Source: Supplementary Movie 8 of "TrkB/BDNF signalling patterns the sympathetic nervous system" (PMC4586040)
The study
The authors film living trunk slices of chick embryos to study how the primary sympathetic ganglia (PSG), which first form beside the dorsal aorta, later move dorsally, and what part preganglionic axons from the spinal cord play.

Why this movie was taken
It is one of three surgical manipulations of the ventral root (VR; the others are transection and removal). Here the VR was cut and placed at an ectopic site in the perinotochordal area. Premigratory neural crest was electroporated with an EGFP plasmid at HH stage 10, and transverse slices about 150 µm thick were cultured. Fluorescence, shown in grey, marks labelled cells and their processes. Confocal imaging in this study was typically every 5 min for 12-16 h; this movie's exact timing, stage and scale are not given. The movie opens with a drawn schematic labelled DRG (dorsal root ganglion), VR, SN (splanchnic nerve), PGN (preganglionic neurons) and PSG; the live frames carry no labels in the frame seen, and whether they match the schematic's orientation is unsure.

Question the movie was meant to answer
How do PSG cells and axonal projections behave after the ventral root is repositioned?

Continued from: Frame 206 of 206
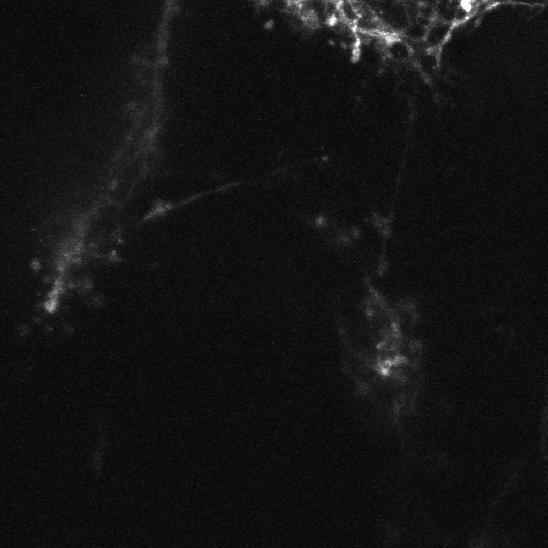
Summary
In chick sympathetic development, crest-derived PSG cells form beside the dorsal aorta and later move dorsally, while preganglionic axons leave the cord through the ventral root. Timing is known only as frame number. Time skips at frame 44, and three caption holds (19–28, 92–101, 150–159) are frozen images in which no time passes.

After VR repositioning, PSG cells first probed on several sides (17–36), then polarised (43). Individual cells migrated toward the stream near the original VR, using extend-and-contract movement and brief contacts, and the foremost apparently touched a stream process (84). The main ganglion body stayed fixed until about 105, repeatedly rearranging. The lead cell then extended a long process through a veered-off cell toward the repositioned VR extensions (105–127). The VR process forked; one arm briefly touched that bridge (about 136–142) and withdrew, while the other grew on and apparently met the ganglion's apex by 172. From about 105 the ganglion's body also moved dorsally and slightly medially, toward the VR, mostly by 146. Its signal midpoint moved about a third of its length by 191, of which up to about 40% could be local tissue drift, and its rear drew up most. The VR–PSG link persisted, thin and faint, to 206, while the lead cell lost its stream contact and the cell left on the bridge fragmented. From about 170 the background dims too, so late fading may reflect imaging, focus loss or declining health.

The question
Partly answered. After repositioning, VR extensions grew toward the PSG, and some PSG cells and processes reached toward them (127–146). The VR–PSG association appeared by 172 and lasted through 206, fitting the authors' "meet and are maintained". The ganglion did not reach the root: its body shifted modestly and compacted, most of that before contact, while individual cells moved farther, and the first went toward the original VR region (44–84). The study's other movies give context. After VR ablation (Movie 7) most PSG cells stay put ("Majority remain confused") while a few leave toward a regenerating root. Without manipulation, PSG protrusions also reach the VR (Movie 4), and VR processes reach the PSG as a bundle much thicker than this thread (Movie 5). So reaching between the two is not unique to repositioning; what is new here is its place. The movie supports redirected projections and local attraction or stabilisation. It cannot establish the molecule, synapse formation or whether the labelled VR extensions are preganglionic axons, and with possible depth overlap, mutual attraction remains an inference.

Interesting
1. PSG leaders first approached the original VR region (44–84), away from the displaced root. Residual root cells, crest or matrix may retain a cue. Moderately sure of the direction, unsure of the cause. Test by ablating that region or grafting it elsewhere.

2. The lead cell's process held onto a neighbour, then a branch extended beyond it (105–127); when the neighbour let go, the outer tip withdrew (172). Cells may act as anchors for long-range searching. Fairly sure of the sequence, less so of anchoring or which cell owns the branch. Test with multicolour labelling and laser cutting of the neighbour or process.

3. The VR process forked, and the arm that touched the bridge was lost while the arm that met the ganglion persisted (129–206). This suggests that the partner decides which contact is stabilised, since touch alone did not save the first arm. Fairly sure of the fork and the loss, low to moderate on the cause, given fading and depth. Because premigratory crest was the labelling target, the shaft could be axonal or glial. Test by severing the contact during imaging, then staining for axonal and Schwann-precursor markers.

